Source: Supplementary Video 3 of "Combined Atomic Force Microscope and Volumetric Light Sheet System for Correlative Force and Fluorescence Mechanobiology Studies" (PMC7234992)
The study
The authors build a microscope that joins side-view light sheet fluorescence imaging to an atomic force microscope (AFM), and use it to study macrophage phagocytosis by imaging F-actin while measuring force.

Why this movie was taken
A live RAW 264.7 mouse macrophage expresses HaloTag F-tractin labelled with JaneliaFluor 549, which reports F-actin (colour scale: brighter is more signal). An IgG-coated bead, about 6 µm wide, fixed to an AFM cantilever, is lowered to about 0.5 µm above the cell and its base height held for 1800 s. The bead's own fluorescence channel is not shown. Top: one fixed vertical (x-z) plane, seen from the side. Bottom: force on the bead (nN) against time (s), whole trace drawn; negative is downward, towards the cell. Acquisition about 1.25 frames per second; the movie appears subsampled, and may include the later bead withdrawal (unsure). Scale bar probably 5 µm.

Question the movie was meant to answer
How do cell shape and F-actin distribution change over time in the presence of the bead, and how do they relate to the force?

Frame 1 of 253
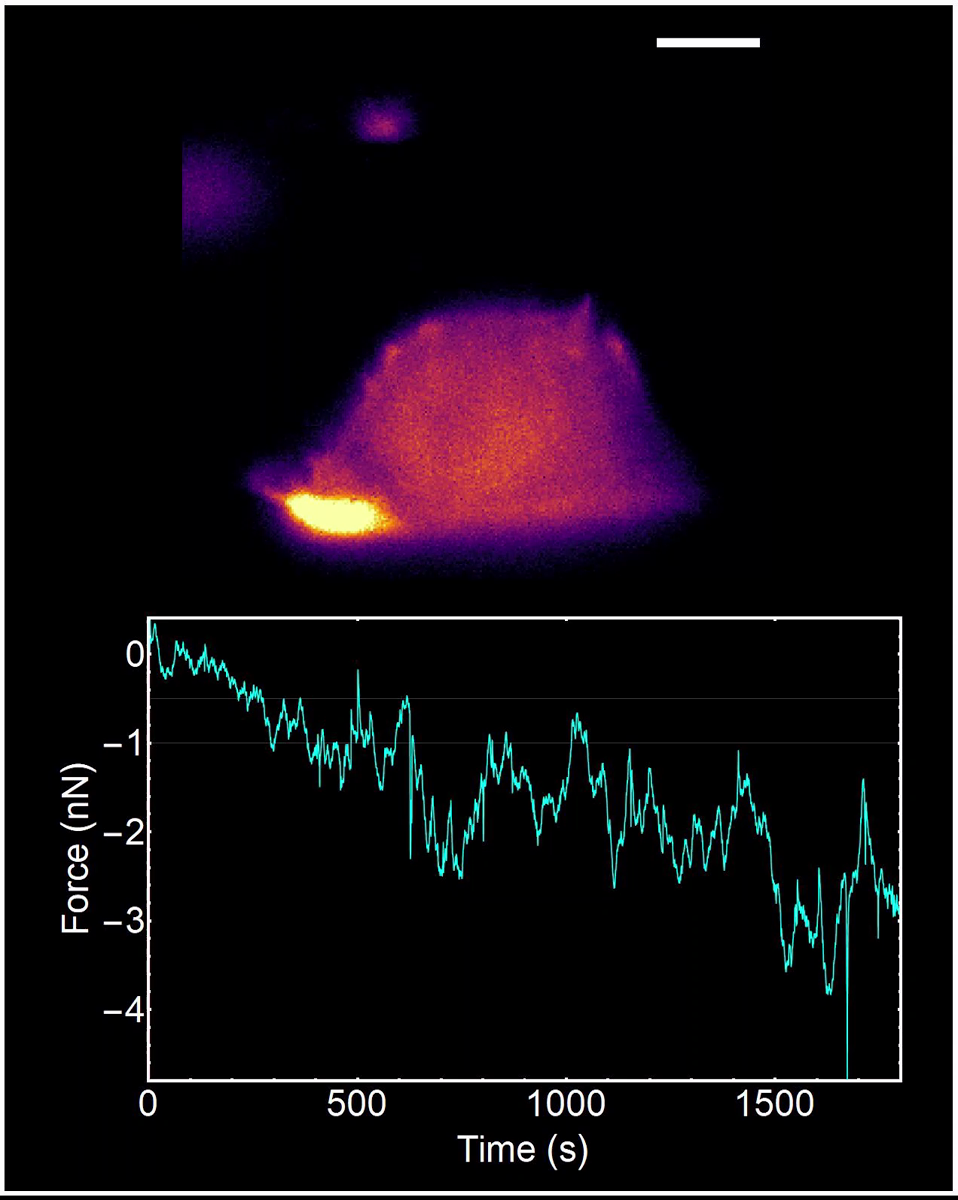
This RAW 264.7 macrophage is a professional phagocyte facing a target it can grip but not carry away. In macrophages generally, Fcγ receptors bind IgG on a particle and trigger Syk and Rho-family GTPase signalling. Arp2/3-driven actin polymerisation then pushes membrane up around the target as a phagocytic cup, while actin turnover and myosin can help draw it inward. Because the bead is fixed to a cantilever, that pull becomes measurable: downward traction bends the cantilever and gives negative force, while pushing drives it positive. The experiment asks which actin structures accompany each.

For now the cell looks unengaged. It sits as a dome about 12 µm tall on a broader adherent base, with no F-actin-rich cup on its upper surface. The F-tractin there marks only small cortical patches and a short pointed protrusion, probably a ruffle or filopodium seen edge-on. The densest F-actin lies at one basal margin, so actin assembly is polarised toward the substrate, perhaps in a lamellipodium or podosome cluster. The diffuse interior signal probably includes unbound reporter. The bead is unseen, so contact cannot be judged directly, but the pre-drawn trace starts near zero, consistent with little load at the outset.

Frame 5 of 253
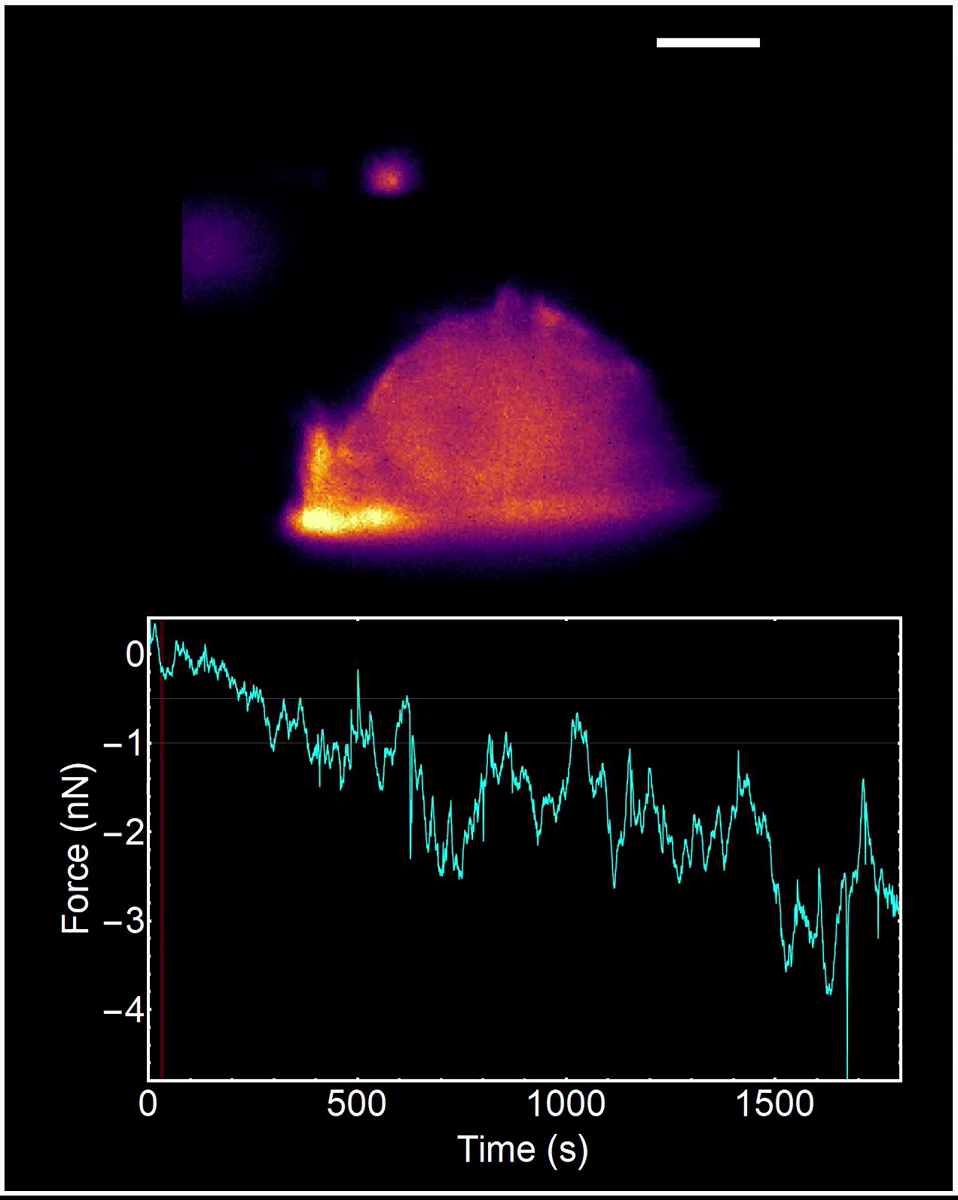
The macrophage is folding its actin-rich leading margin upward into a dorsal ruffle. Over about 35 s on the movie's time cursor, the low F-tractin-rich edge tilts off the substrate, draws inward by roughly 2 µm, and becomes an upright sheet about 5 µm tall. The saturated basal patch thins into smaller foci as this happens. A lamellipodium that loses adhesion while Arp2/3-driven assembly and retrograde flow continue would behave this way, but local disassembly and new polymerisation may contribute too. Macrophages ruffle constitutively, so this need not be a response to IgG.

Off-cell signals above the macrophage drop together by about 2.5 µm, then stop, probably marking the cantilever's arrival. The cell's flat top then becomes more peaked, with a small bump and a shifting cortical F-actin patch, but no cup. The bump lies more than 5 µm to one side of the compact off-cell signal, so it is likelier to be ordinary ruffling than probing of a bead hanging below that signal. Force falls only from about +0.3 to −0.2 nN and soon rebounds in the trace, too little to establish sustained pulling.

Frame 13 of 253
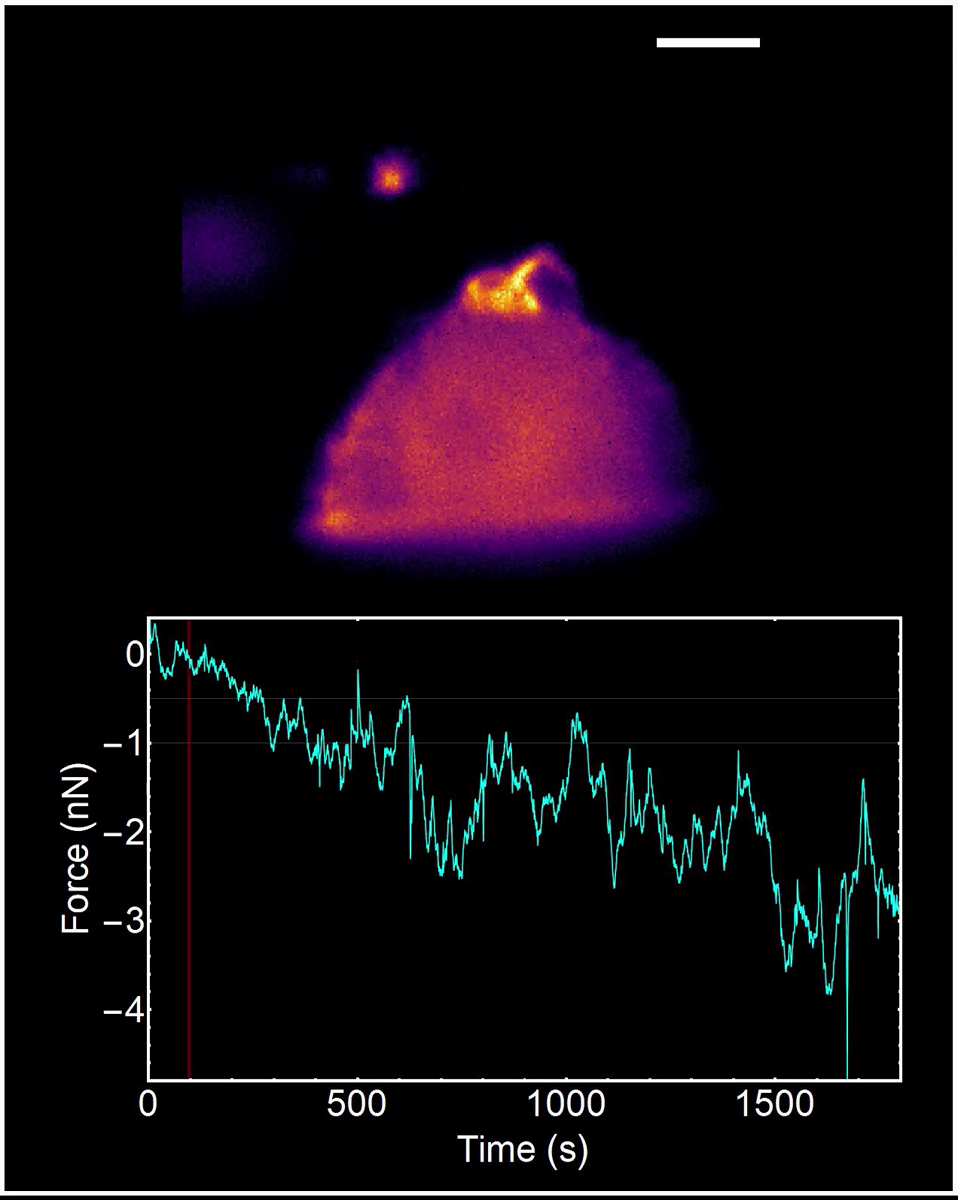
The macrophage is switching its strongest F-actin assembly from the substrate-facing margin to its apex. Within about 65 s, a compact F-tractin-rich focus appears on top, extends a spike, then broadens into a crest rising roughly 2 µm. It brightens while the basal and flank structures are still present, so local polymerisation is likelier than a ruffle travelling up the side. The basal patch and flank ruffle then fade and the margin draws in slightly, as if the sites compete for actin or Arp2/3, though material could also leave this plane.

The crest finally arches over a dark pocket about 2 µm wide. That is too small for the whole bead and resembles a folding ruffle or macropinocytic cup. The crest also builds about 5–6 µm to one side of the signal that marks the cantilever, whereas a bead 6 µm wide hanging there would reach only about 3 µm from its own axis; at most the near edge of the crest could touch it, so Fcγ receptor engagement is possible but not the simplest reading. A dark rounded zone inside the fading flank may be a vacuole, perhaps a macropinosome. Force recovers from −0.2 nN to around zero, so this apical assembly is not yet producing sustained traction.

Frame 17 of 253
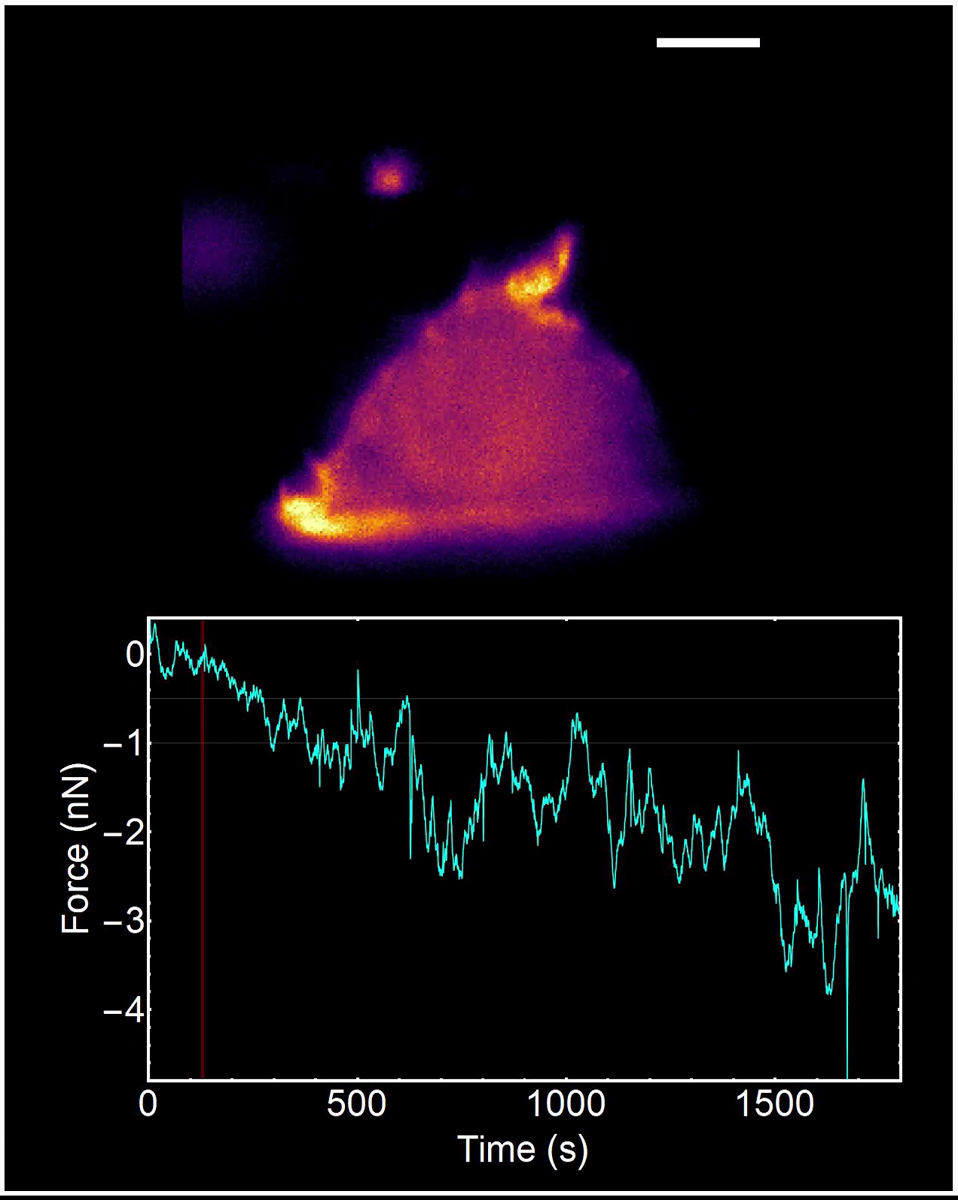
The macrophage is reshaping its apical actin into one upright sheet while restarting protrusion along the substrate. Over about 30 s the arch over the small pocket is lost, with no F-actin-ringed vesicle visible below, so the pocket probably opened or collapsed rather than sealing as a macropinosome. The sheet brightens and lengthens as it shifts down one side of the apex, then dims and shortens slightly. It moves away from the cantilever signal, to about 7 µm to one side, well beyond the reach of a 6 µm bead, and no opposite arm forms. A free ruffle therefore fits better than a cup arm following the bead's flank.

At the basal margin, F-tractin brightens from a faint focus to saturation as the edge advances about 2 µm, suggesting renewed Arp2/3-driven assembly in a lamellipodium. This regrowth starts while the apical sheet is still strengthening, which weakens the earlier idea of simple competition for actin; the two sites may cycle semi-independently. Force stays within about 0.2 nN of zero, so neither protrusion yet pulls strongly on the bead.

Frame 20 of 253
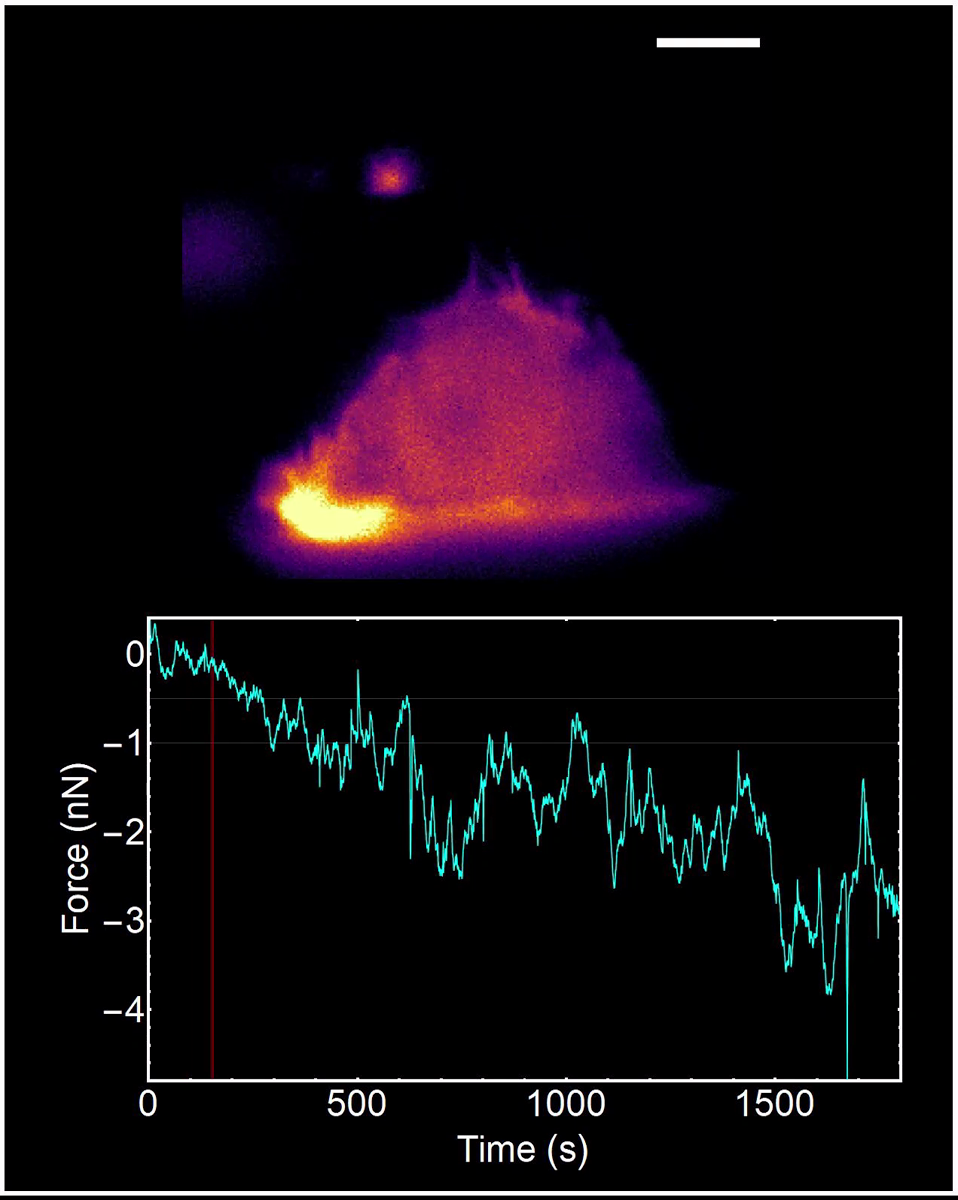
The macrophage is dismantling its apical ruffle while putting much more F-actin into its adherent base. Over about 22 s the tall sheet shortens and folds, condenses into a compact focus, then loses most of its F-tractin signal. Severing and depolymerisation, probably cofilin-driven, would do this once Arp2/3 assembly stops, though some of the sheet may have left the plane. Its rapid loss favours a transient free ruffle over a stable phagocytic cup arm. Thin spikes remain on the apex, perhaps filopodia or ruffle edges that could still probe the bead.

At the base, the saturated patch spreads inward to about 5 µm, small ruffles rise on the flank above it, and both margins extend outward by roughly 1–2 µm. The cell is thus spreading, probably strengthening its anchorage. Apical loss with basal gain revives the possibility of competition for actin, but does not prove it. Force stays near −0.1 nN, so retraction of the sheet did not drag the bead appreciably.

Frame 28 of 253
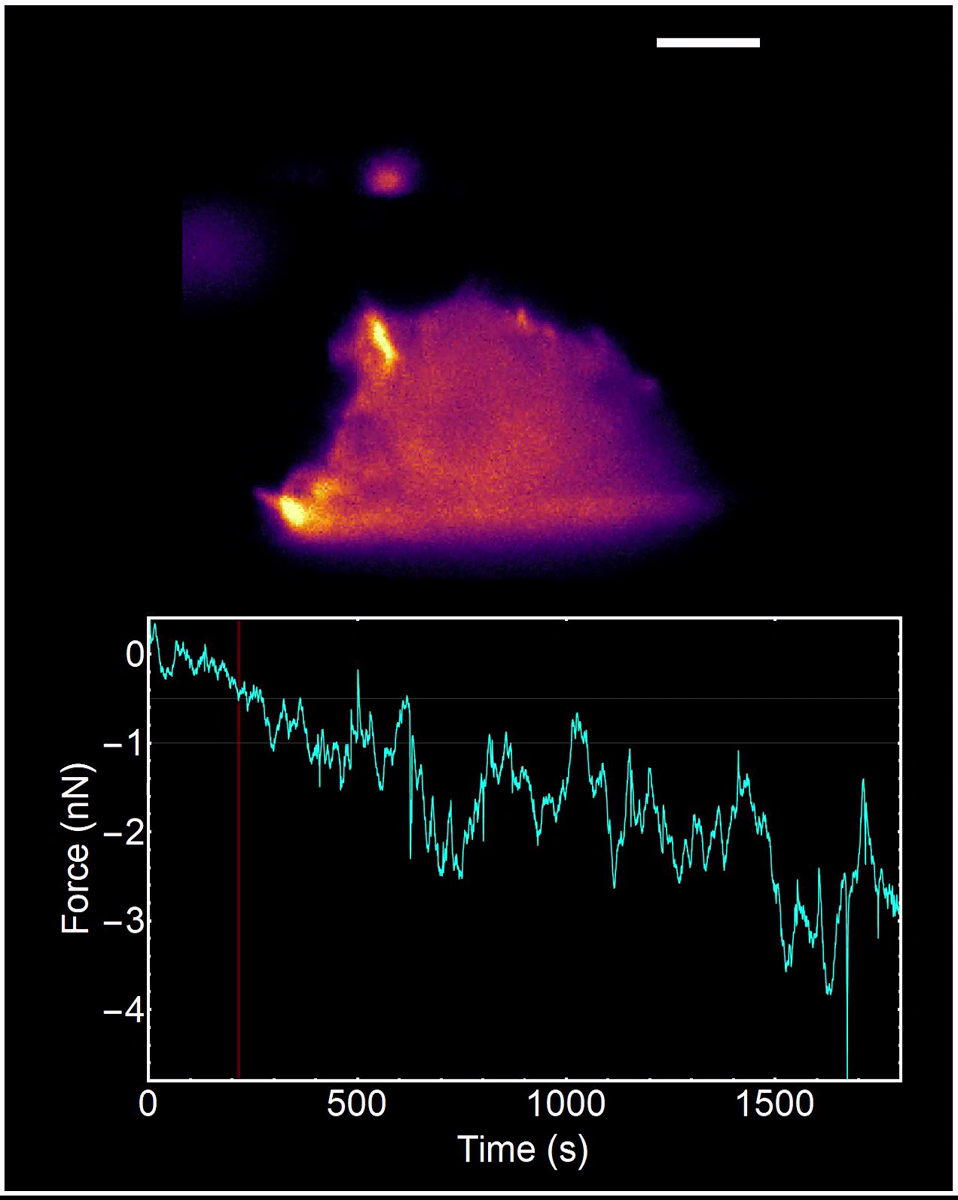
The macrophage is recycling its basal F-actin through another flank ruffle while building a separate actin structure higher up, as the bead's load starts to turn steadily negative. Over about 60 s, the saturated basal patch climbs the flank, curls outward and folds back down around a small dark pocket. It leaves a compact marginal focus, so the earlier basal gain was more a prelude to ruffling than lasting anchorage. The pocket could be an attempted macropinocytic cup, but closure is not resolved.

A distinct F-tractin focus arises on the upper flank while the basal ruffle is still bright, pointing to local assembly. It extends upward into a rod about 2.5 µm long at a new shoulder, leaving the flank below concave. The apex loses its tall spikes. Unlike the earlier apical ruffles, this shoulder rises directly beneath the cantilever signal, so it is the first actin structure well placed to touch the bead.

Force slips from about −0.1 to −0.45 nN, perhaps early traction on the bead, although drift is possible. The shoulder actin could contribute or brace the cortex, but no cup is visible in this plane, so linking them remains a guess.

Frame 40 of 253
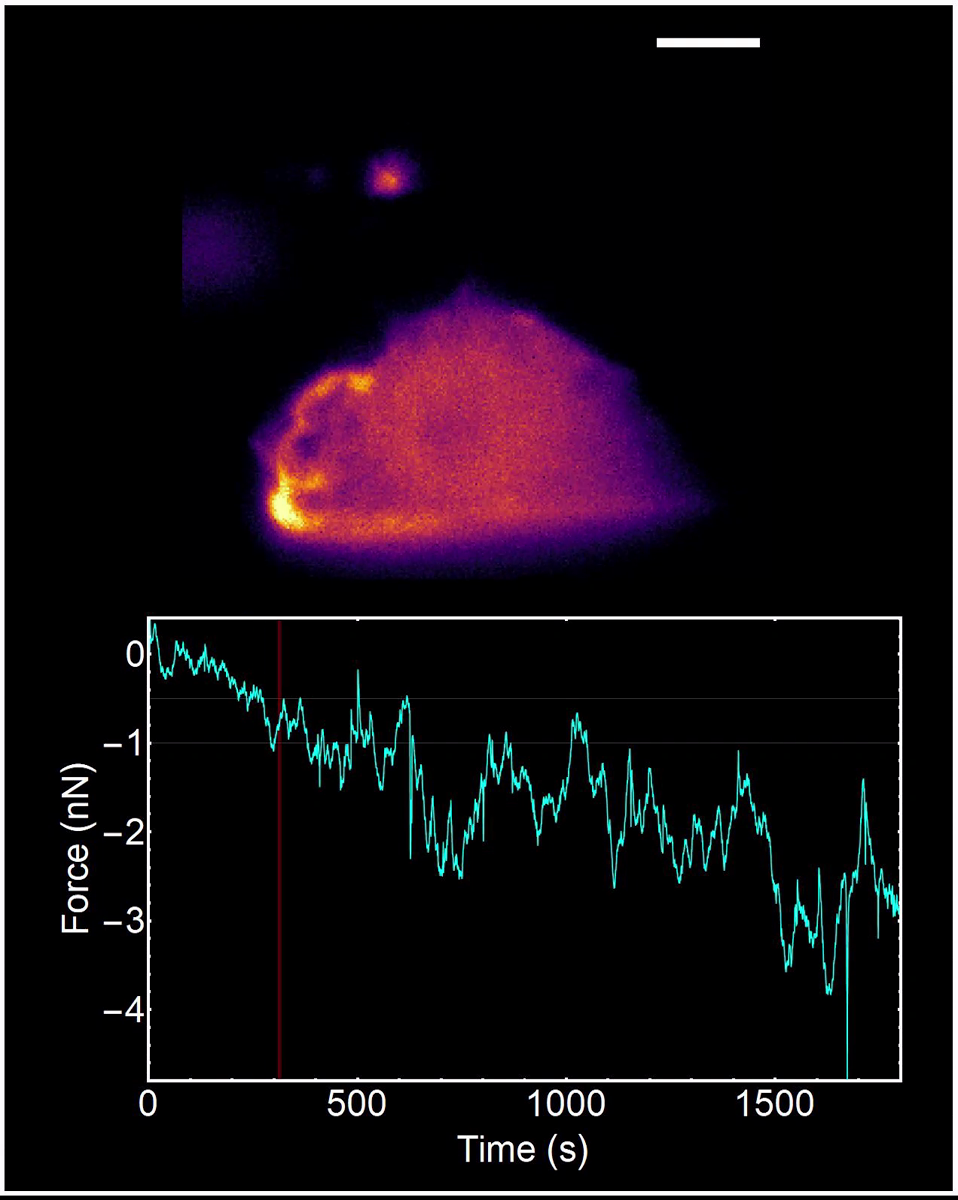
The macrophage first dismantles its shoulder and basal F-actin, then pushes the concave flank out and covers it with a new actin-rich rim. Over the first 50 s or so the shoulder rod fluctuates, shortens and finally dims while the basal ruffle flares and collapses. Load stays almost flat near −0.45 nN as long as the rod remains bright, and deepens only as it disappears. The rod may help hold this early load, but its growth is clearly not what increases it.

A faint, F-tractin-poor bulge then appears outside the older flank cortex. Within about 30 s it becomes an F-actin-rich arc roughly 6 µm tall over dark pockets, while the base re-brightens to saturation and the inner cortical line disappears. This order fits a bleb, where pressure lifts membrane off the cortex and actin reassembles beneath it. A thin ruffle folding back and trapping fluid, as in macropinocytosis, fits the branched basal actin and dark pockets equally well.

Force deepens from about −0.45 to −1.1 nN as the bulge grows, then eases to about −0.7. Myosin contraction could both pull the bead and raise internal pressure, but that is a guess; the apex keeps only a small peak and no cup.

